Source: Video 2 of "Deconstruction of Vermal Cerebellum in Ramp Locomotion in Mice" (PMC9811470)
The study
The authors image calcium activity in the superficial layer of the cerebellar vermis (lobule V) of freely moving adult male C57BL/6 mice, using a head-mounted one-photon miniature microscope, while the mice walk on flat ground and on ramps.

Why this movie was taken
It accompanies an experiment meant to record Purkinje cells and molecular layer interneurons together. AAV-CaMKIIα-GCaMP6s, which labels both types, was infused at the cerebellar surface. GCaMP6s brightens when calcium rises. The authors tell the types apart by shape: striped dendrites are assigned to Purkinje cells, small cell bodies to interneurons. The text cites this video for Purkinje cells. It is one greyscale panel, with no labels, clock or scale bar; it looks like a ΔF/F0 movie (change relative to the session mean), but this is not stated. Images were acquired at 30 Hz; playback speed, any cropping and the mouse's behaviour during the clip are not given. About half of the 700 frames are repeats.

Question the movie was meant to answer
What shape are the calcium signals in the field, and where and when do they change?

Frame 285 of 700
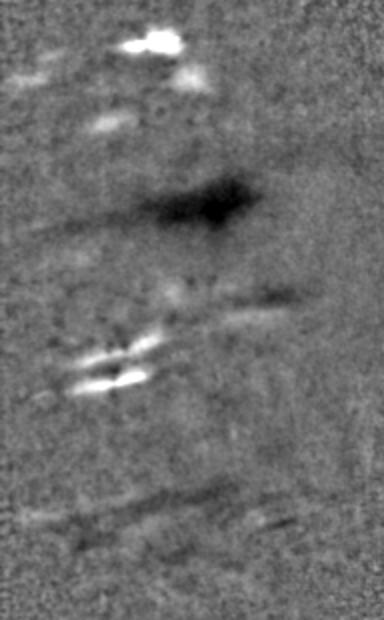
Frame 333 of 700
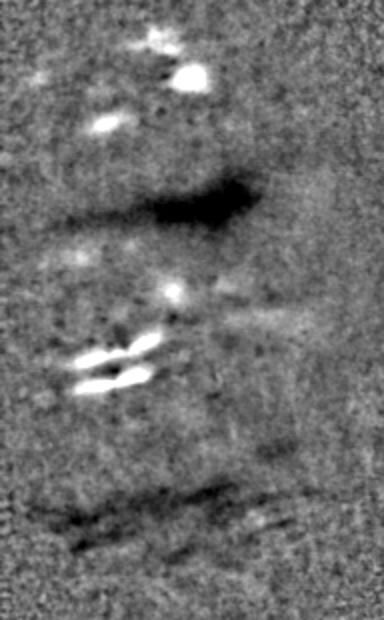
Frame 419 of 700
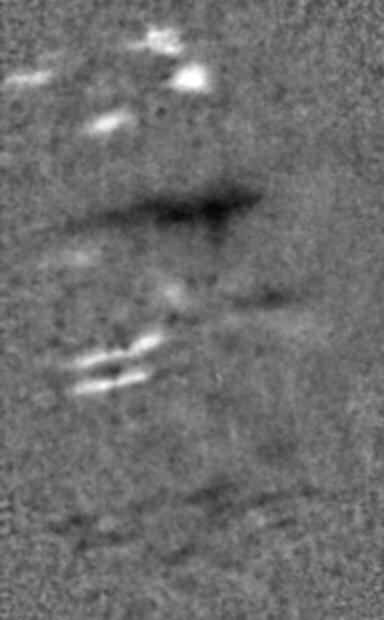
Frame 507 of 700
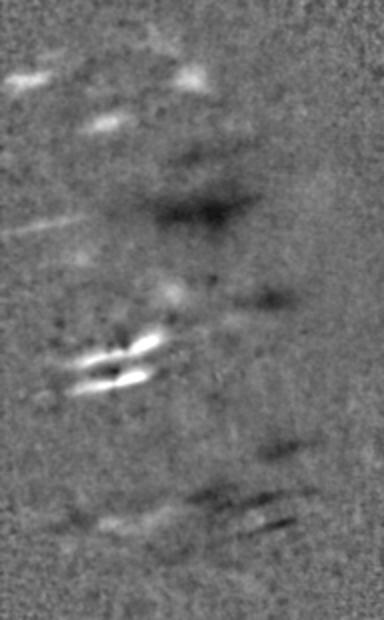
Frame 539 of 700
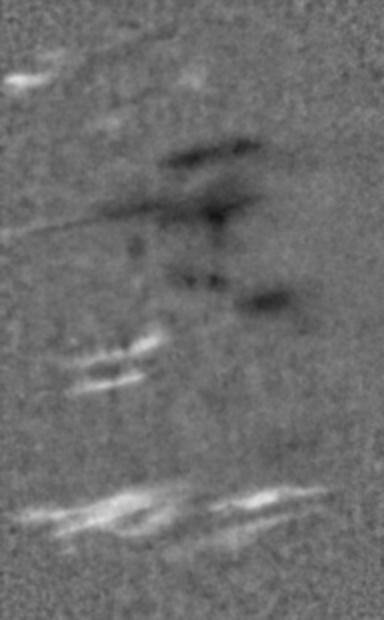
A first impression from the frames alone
A long field-wide state with the pair and compact sources raised and the cluster low. Frames: from about 300 to 499 the pair, several rounded sources and the fine background texture are all stronger, peaking near 359, while the cluster forms dark stripes. The state then dissolves as the cluster recovers by 539. Known: in other work, locomotion raises granule-cell and interneuron calcium widely in lobule IV/V (PMC3411825). Inference: this could be a behavioural state that raises parallel-fibre and interneuron activity while climbing-fibre bursts in the cluster become rare. Blood volume, slow focus drift or background subtraction could produce the same opposition.

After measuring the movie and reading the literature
Interneuron-like rise with Purkinje dip, already in paper
In one slow episode of one clip, 7 of 10 bright areas brighten while all 18 parts of a Purkinje-stripe cluster darken, which fits the interneuron-up, Purkinje-down pattern the authors already report for walking; the "stronger background" is a frozen texture that probably comes from processing.

What cannot be tested comes first. The mouse's behaviour, raw fluorescence and a calcium-independent channel are not available, so the cause of this episode is inferred.

The observation is real. Between about frames 285 and 519, 7 of 10 segmented areas outside the lower cluster brighten and 3 darken, while 18 of 18 parts of the cluster darken. Most changes exceed what similar patches of empty background do. The cluster lies below the frame median in 117 of 118 decoded frames, and its dark stripes have the shape of its own bright events (r = -0.77). But these are parts of one cluster in one large episode.

Video 3 is probably the same recording: contrast rises together and both jump at frame 23, and Figure S8 says interneuron and Purkinje images were separated by PCA-ICA. Its interneuron-like spots rise over the same frames. Across its 4 rises the pair rises in 4 and the cluster falls in 3; in the last the cluster rises. Video 1, the only independent movie, shows the interneuron rise in 2 of 2 passes of walking, but no Purkinje signal. A movement bout is thus the likeliest setting, not a shown one.

One of my measurements weakens the case. Empty background also follows the interneuron signal, with either sign: median |r| is 0.72. The high correlations of the pair (0.94) and cluster (-0.74) therefore prove little. A dark band that looks like a vessel darkens in 4 of 4 rises. Separation or mean subtraction may deepen the dark stripes, perhaps create them.

The background part should be dropped. Texture grows 2.3-fold, but as a frozen pattern with nearly flat frame-to-frame noise. At frame 155 it jumps 2.6-fold here and 1.36-fold in Video 3, so it is not shared motion or tissue activity. Component leak is likely; Video 1's similar texture leaves normalisation as an alternative.

Rare climbing-fibre bursts are not supported: bright cluster events are few in the whole clip, and complex-spike rates in lobule IV/V were not reduced by walking in earlier work.

The opposition is already the paper's claim: section 2.7, Figures S9 and S10 from this experiment and the model in Figure 9. A minority of uphill Purkinje cells in S10D may cover the pair. Left as new is a single-field, single-episode example. Observation confirmed; interpretation partly supported; low interest.

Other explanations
1) Component separation or mean subtraction makes or deepens the dark stripes (about 45% that it contributes substantially, 20% that it explains all). For: Figure S8B states PCA-ICA separation; empty background takes the interneuron time course with both signs; textures of Videos 2 and 3 are anticorrelated in the state (-0.26 to -0.35, shifted controls within 0.1); the dark band, a likely vessel shadow, falls in 4 of 4 rises. Against: 18 of 18 territories share one sign and exceed most of the background null; Video 3 changes only 0.4 at the cluster. 2) Display gain alone (under 5%): noise would scale, and signs would not reverse. 3) Motion or focus (about 10%): Video 3 shifts at sampled frames 281-521 are at most 0.3 px; axial drift untested. 4) Blood volume (about 10%): fits the band, poorly the compact sources; untested. 5) Texture as real diffuse activity (about 5%): at 155 it jumps 2.6-fold here and 1.36-fold in Video 3; V3 plus cluster traces explain 77% of background variance (shift control mean 12%, maximum 33%). Against the pure processing reading: Video 1, apparently a plain interneuron movie, also has texture that follows its signal (r 0.997) and returns in the second pass (r 0.95), so a fixed pattern scaled by normalisation is a possible alternative source.

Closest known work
Nearest: PMC9811470 (source, opened): the same opposition, trial-averaged over 9 CaMKII mice. Left as new: only a single-episode view with a stripe pair going up while 18 of 18 territories of a cluster go down, in one field. PMC3411825 (opened by passages): walking raises granule-cell and interneuron calcium in lobule IV/V; Purkinje complex spikes become more co-active and their rate is not lowered (1.23 Hz rest, 1.44 Hz locomotion, 6 cells), which supports the interneuron half and speaks against rare bursts. PMC5172235 (opened by passages): single Purkinje dendrites depolarise or hyperpolarise through a walking bout under interneuron control; voltage, not calcium, in head-fixed mice. PMC6120752: abstract opening seen only, not opened.

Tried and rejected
Correlation with Video 3 as evidence: withdrawn after a check, though it beat circular shifts and phase-randomised surrogates (p below 0.001 for sources and cluster, 0.01 for band). Small local-extremum count: 109 up and 99 down outside the cluster box, 45 up and 54 down inside; it mainly counts background speckle and does not separate cluster from field, so area segmentation with a patch null replaced it. Display gain: rejected. Lateral drift: rejected within the state. Focus test from source width or Video 3 fine-to-coarse ratio: no usable result (width grows with brightness; the second output was cut off). Pair centroids: not used, weights shift with brightness. The 4-frame lag of the cluster: not used. Search for PCA-ICA crosstalk papers: none on this exact artefact.

